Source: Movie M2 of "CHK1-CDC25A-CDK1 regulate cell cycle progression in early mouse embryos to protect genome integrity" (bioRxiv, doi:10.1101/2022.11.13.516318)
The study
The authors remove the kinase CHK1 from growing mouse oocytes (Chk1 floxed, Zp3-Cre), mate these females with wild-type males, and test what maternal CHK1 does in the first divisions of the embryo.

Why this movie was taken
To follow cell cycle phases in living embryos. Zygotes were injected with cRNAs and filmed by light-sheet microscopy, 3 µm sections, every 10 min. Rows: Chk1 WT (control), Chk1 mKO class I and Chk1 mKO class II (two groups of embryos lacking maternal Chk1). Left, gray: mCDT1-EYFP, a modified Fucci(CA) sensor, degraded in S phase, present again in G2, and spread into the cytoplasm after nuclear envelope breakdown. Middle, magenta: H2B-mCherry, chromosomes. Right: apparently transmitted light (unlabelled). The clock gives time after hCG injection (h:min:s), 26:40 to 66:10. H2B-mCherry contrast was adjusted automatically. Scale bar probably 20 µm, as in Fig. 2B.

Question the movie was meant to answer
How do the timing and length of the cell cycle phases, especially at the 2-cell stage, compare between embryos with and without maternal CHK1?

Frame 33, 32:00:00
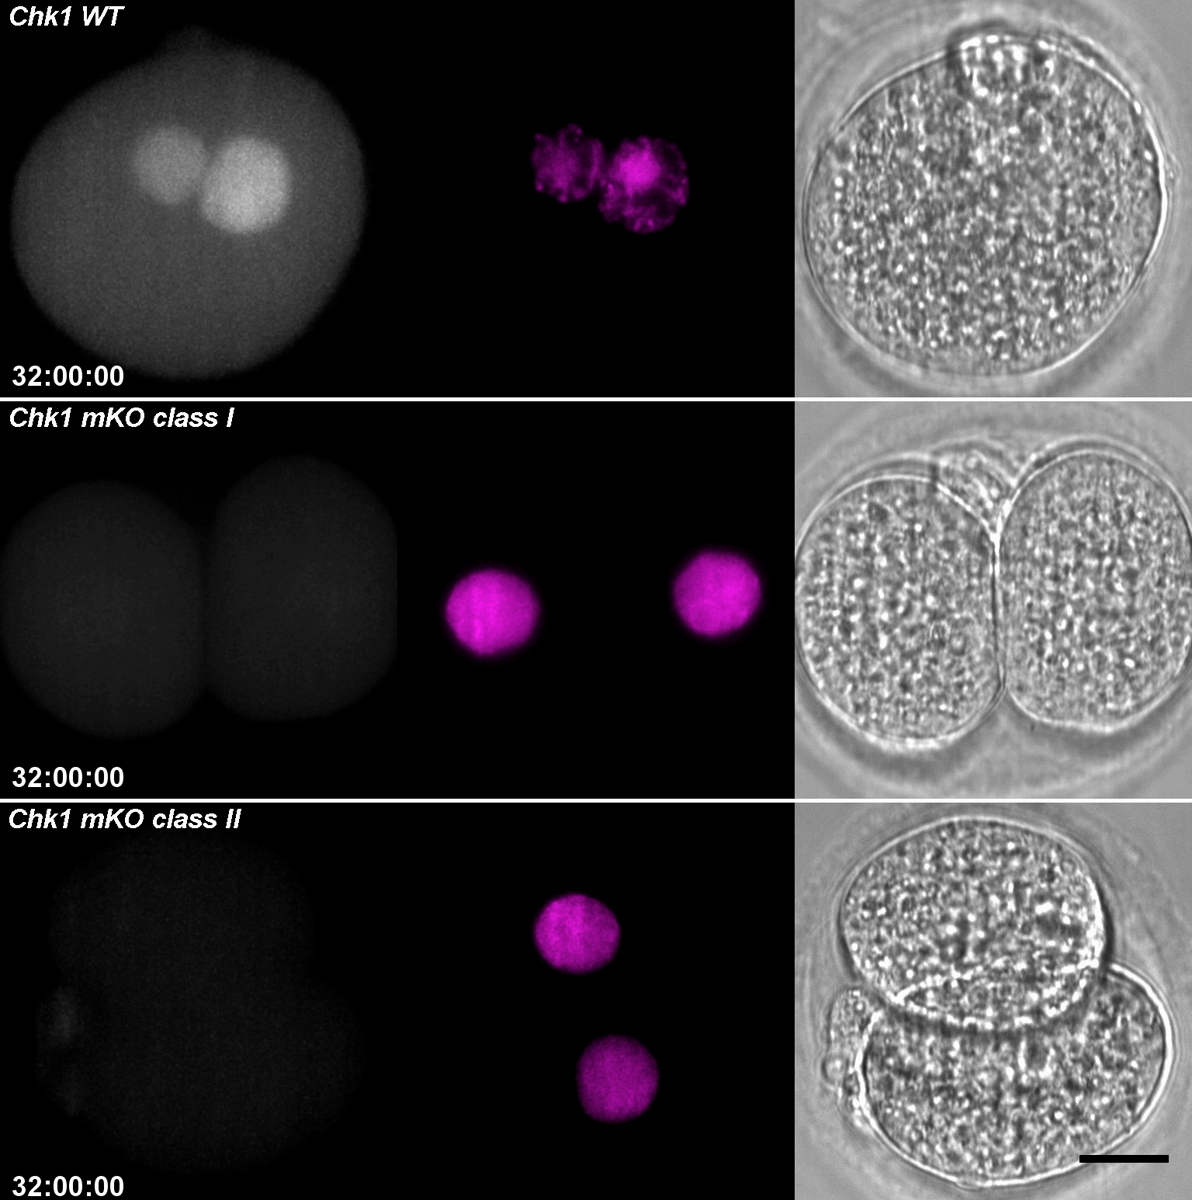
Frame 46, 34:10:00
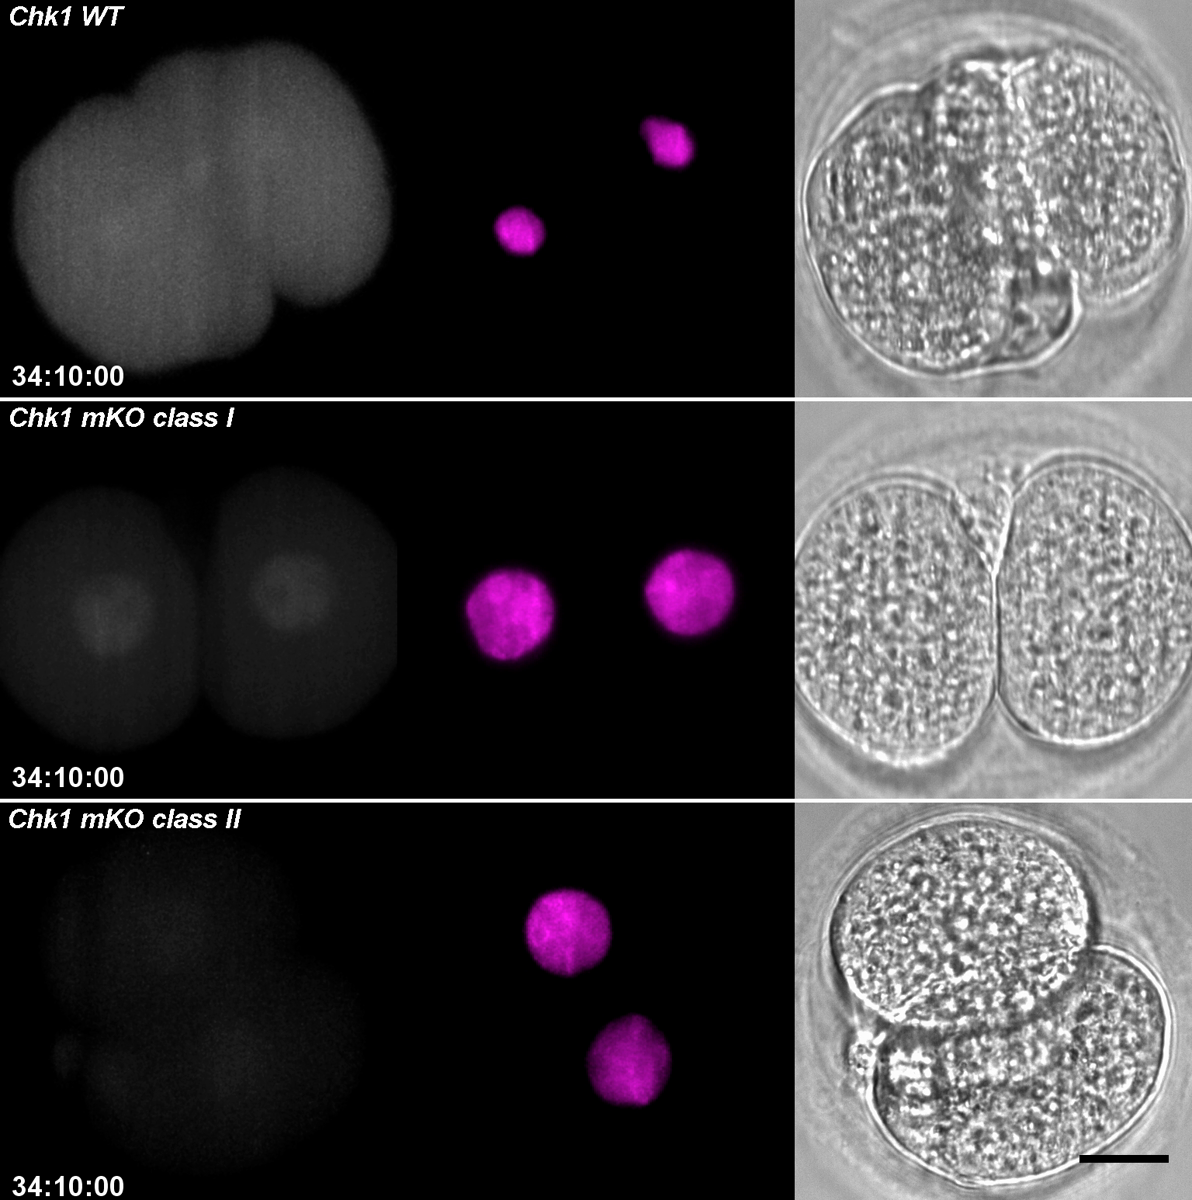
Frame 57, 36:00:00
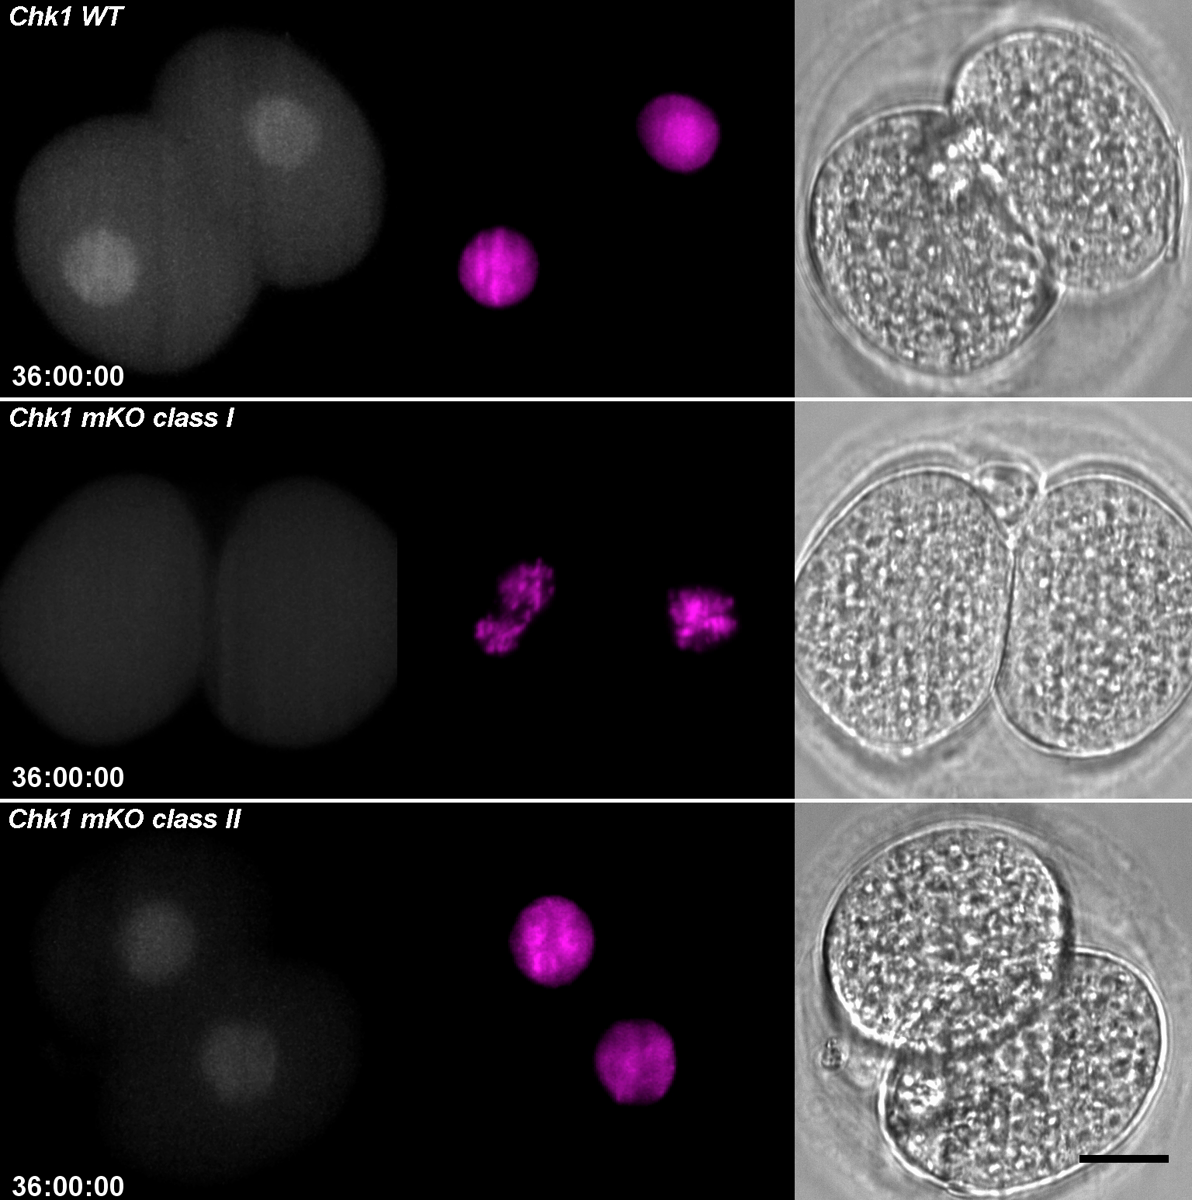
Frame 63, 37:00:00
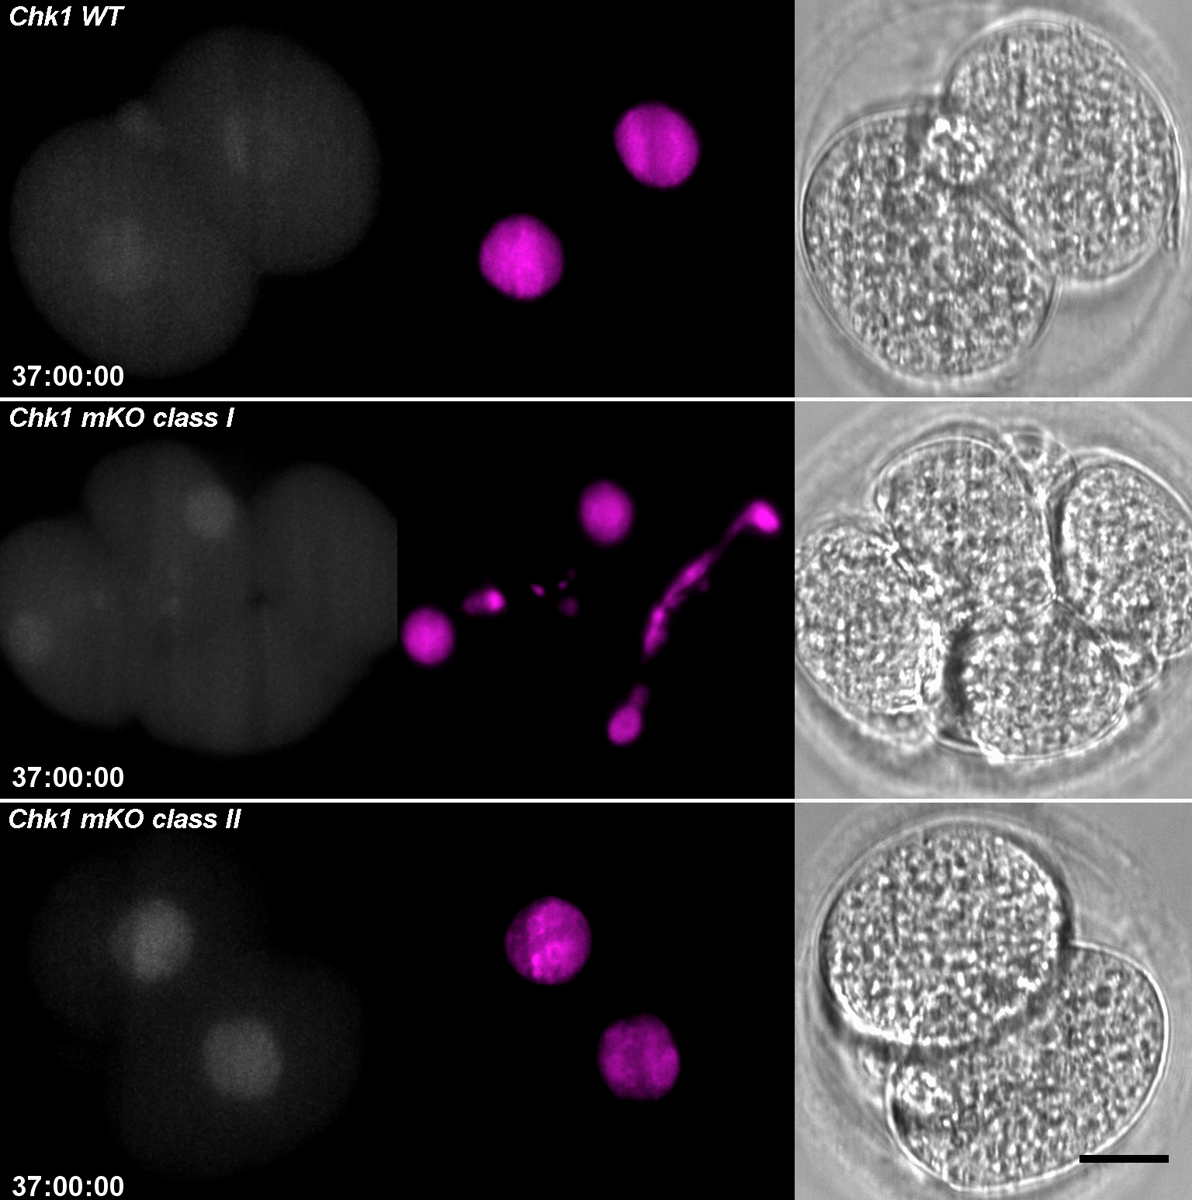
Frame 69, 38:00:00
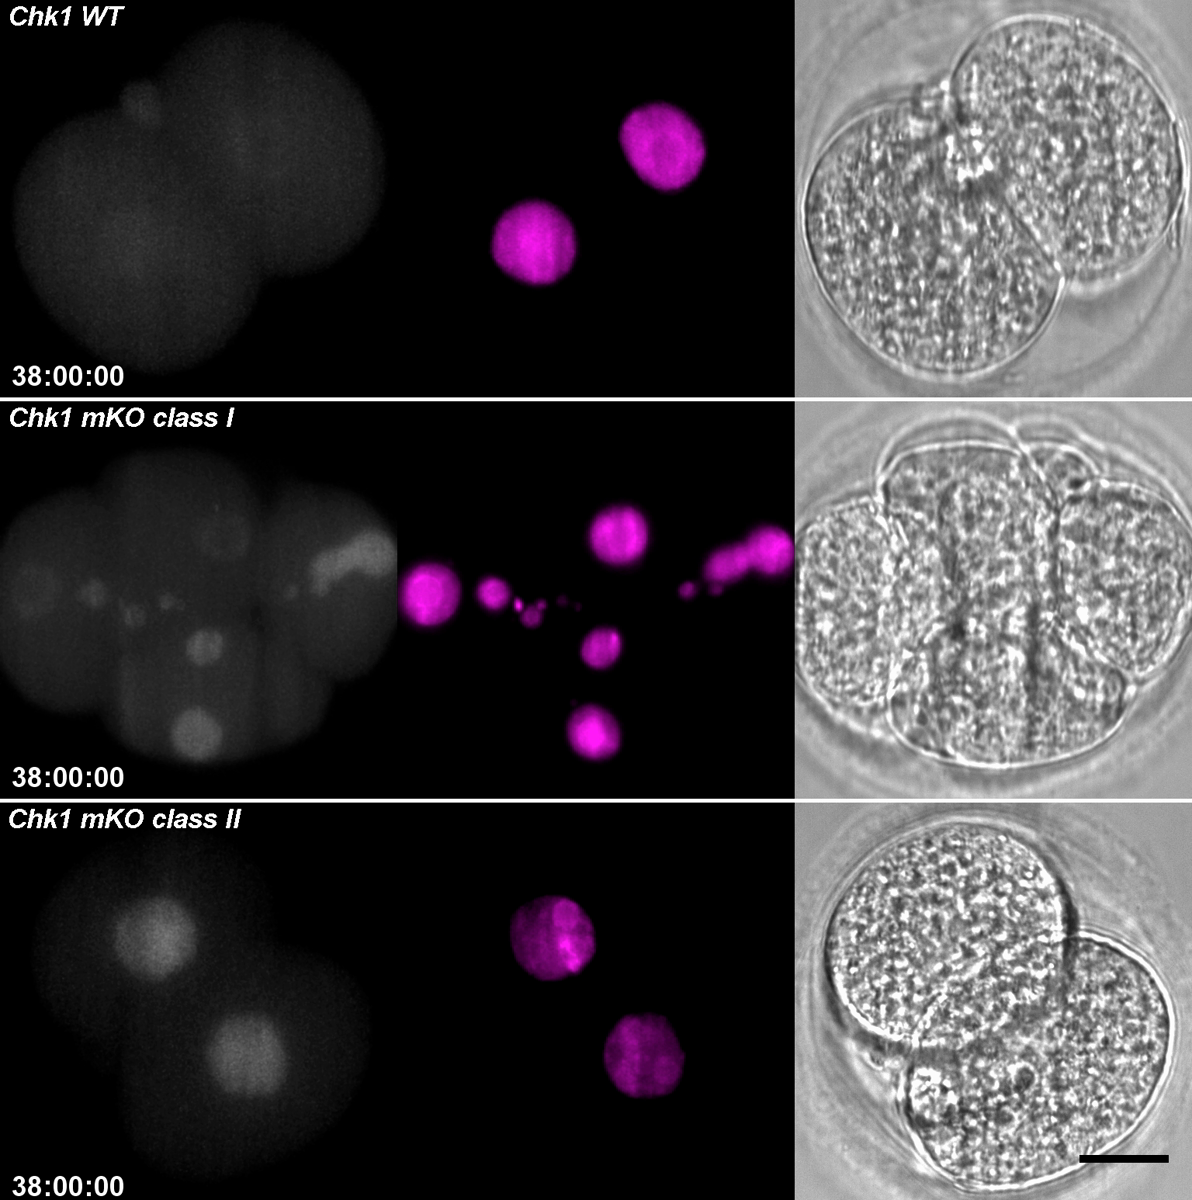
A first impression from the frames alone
Class I's second mitosis lasts as long as a first mitosis. Frames: class I takes about 80-120 min from breakdown to anaphase at 34:30-36:30, against about 80-100 min in all first mitoses and 30-50 min in the later second mitoses of control and class II. Class I's second mitosis occurs at almost the same age as the control's first (32:10-33:50). Known: the first mouse mitosis is longer than the second. Inference: mitotic length may follow the age of the egg cytoplasm rather than division number, so class I may divide before APC/C activation or spindle assembly has switched to the fast mode. The notes attribute the delay to damaged chromosomes; this is a distinct alternative.

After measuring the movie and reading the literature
Too-early second divisions take longer to finish
In all five scorable two-cell mouse embryos that divided about 20 hours too early after loss of maternal CHK1, chromosomes took at least 80 minutes to start separating, against 30-70 minutes in five controls; the cause was not tested, and the age of the egg's cytoplasm alone does not account for it.

No movie or figure here tests the cause: none has a checkpoint inhibitor, a cyclin reporter, or a replication measure in class I cells at mitotic entry. What follows is timing, then inference.

The first reader's timing is right. In M2 all three first mitoses take about 90 minutes from nuclear envelope breakdown to anaphase. Class I's second takes about 90 and 120 minutes in its two blastomeres. Second mitoses of the control and class II embryos, a day later, take 30-40.

The delay repeats. In 5 of 5 scorable early-dividing embryos, 9 of 9 blastomeres take 80-200 minutes. In controls 8 of 8 blastomeres, from 5 embryos, take 30-70. A sixth early embryo tears its chromatin soon after condensation and cannot be timed: it reads as very short or about 200 minutes, depending on what is called anaphase. Scoring was unblinded and sisters are not independent.

The age interpretation is only half consistent. In favour, 3 of 7 early blastomeres match their own embryo's first mitosis, and early second mitoses do not differ significantly from first ones (p=0.054). Against, 4 of 7 are longer, and one late embryo, M5 class II, takes about 110 and 290 minutes at 51-55 hours. That embryo is damaged, so it shows that age is not sufficient rather than irrelevant. The paper also forced wild-type two-cell embryos from G2 at 44 hours: mitosis lasted 1.8 hours against 0.8, with errors in 66%.

I infer that a truncated G2 leaves cells poorly prepared, with damaged or incompletely replicated chromosomes. Somatic cells forced out of early G2 behave alike, and weakened CDK1 feedback lengthens mitosis even without the spindle checkpoint. Incomplete replication stays open: 43% of wild-type embryos still incorporate EdU at 41 hours, after the sensor's S-phase end near 39. Bridges alone do not set length: in one M6 embryo the early bridged blastomere took 120 minutes, its late bridged sister 60, which age could also explain.

Late APC/C activation makes the first mouse mitosis long; a remnant in class I is possible but not needed. The best missing test exists in part: wild-type embryos given Cdc25a divide at about 39-47 hours, but their mitotic length is not plotted.

Nearest known result is the paper's own Fig. 7D. Figs 2, 5 and S5 plot no mitotic length, so the class I measurement is a modest extension.

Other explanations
A. Age-dependent, zygote-like late APC/C activation (about 20% as main cause). For: lengths in M2 and in 3 of 7 blastomeres match first mitoses; in M2 a plate waits about 50 min; the zygotic delay is real (PMC5575289); early sister slower than late sister in one M6 embryo; early against first not significant. Against as sole cause: M5 class II (one damaged embryo, where damage may add its own delay), forced WT mitoses at 46-49 h, and a spread of 80-200 min at 33.8-36.5 h (rho -0.45, p=0.22, n=9, itself not significant).
B. Damage or incomplete replication alone (about 15%). For: bridges, tearing in M6, slow class II; 43% of WT are still EdU-positive at 41 h although the mCDT1 sensor puts S-phase end near 39 h (Fig. S3E,G), so 14 of 15 class I embryos entering from sensor-defined G2 does not prove complete replication. Against: 60 min in a bridged late cell.
C. Direct loss of CHK1 mitotic function (about 3%). Against: 7 mutant first mitoses 80-90 min against 90-100 in 2 WT; M2 class II second mitoses 30 min.
D. Phototoxicity or scoring (about 2%). Against: same-movie controls. Unblinded scoring remains a limit.

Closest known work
Nearest: source preprint Fig. 7D (opened). Same stage, premature second mitosis, prolonged M phase; differs in using WEE/MYT inhibition with CHK1 present. New here: only the same lengthening in CHK1-lacking embryos that divide early unaided, with own-first-mitosis comparison.
PMC5575289 (opened in passages): first mitosis 111 min against second 57 min, APC/C activated late; no premature second mitosis.
PMC12008674 (opened in passages): WEE1 inhibition early in G2 lengthens mitosis in U2OS.
PMC5077699 (opened in passages): weakened CDK1 feedback makes mitosis longer and variable, also without the spindle checkpoint.
PMC7574881 and PMC3123354 (abstract openings only): CHK1 in first cleavage; checkpoint components in mouse preimplantation mitoses.

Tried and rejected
Age as sole rule: not accepted, on one late damaged embryo plus Fig. 7D. Equality with first mitosis as a general rule: 3 of 7 only. CHK1 loss as such: mutant first mitoses and M2 class II are not long. Bridges as sufficient: weakened by one 60-min bridged late blastomere. M4 as an early control with CHK1: the rescued embryo shown divides at 50-51 h, so no early event. M3: first mitoses already lengthened by the drug and mKO2 second mitosis fails. M1: first cycle only. M6 'genome fragmentation' second mitosis: not scorable. M6 'anaphase bridge' first mitosis: onset not bracketed, left out of the own-first comparison. M6 genotype is inferred from early timing, not printed on the movie. Age against length among early cells: not significant.

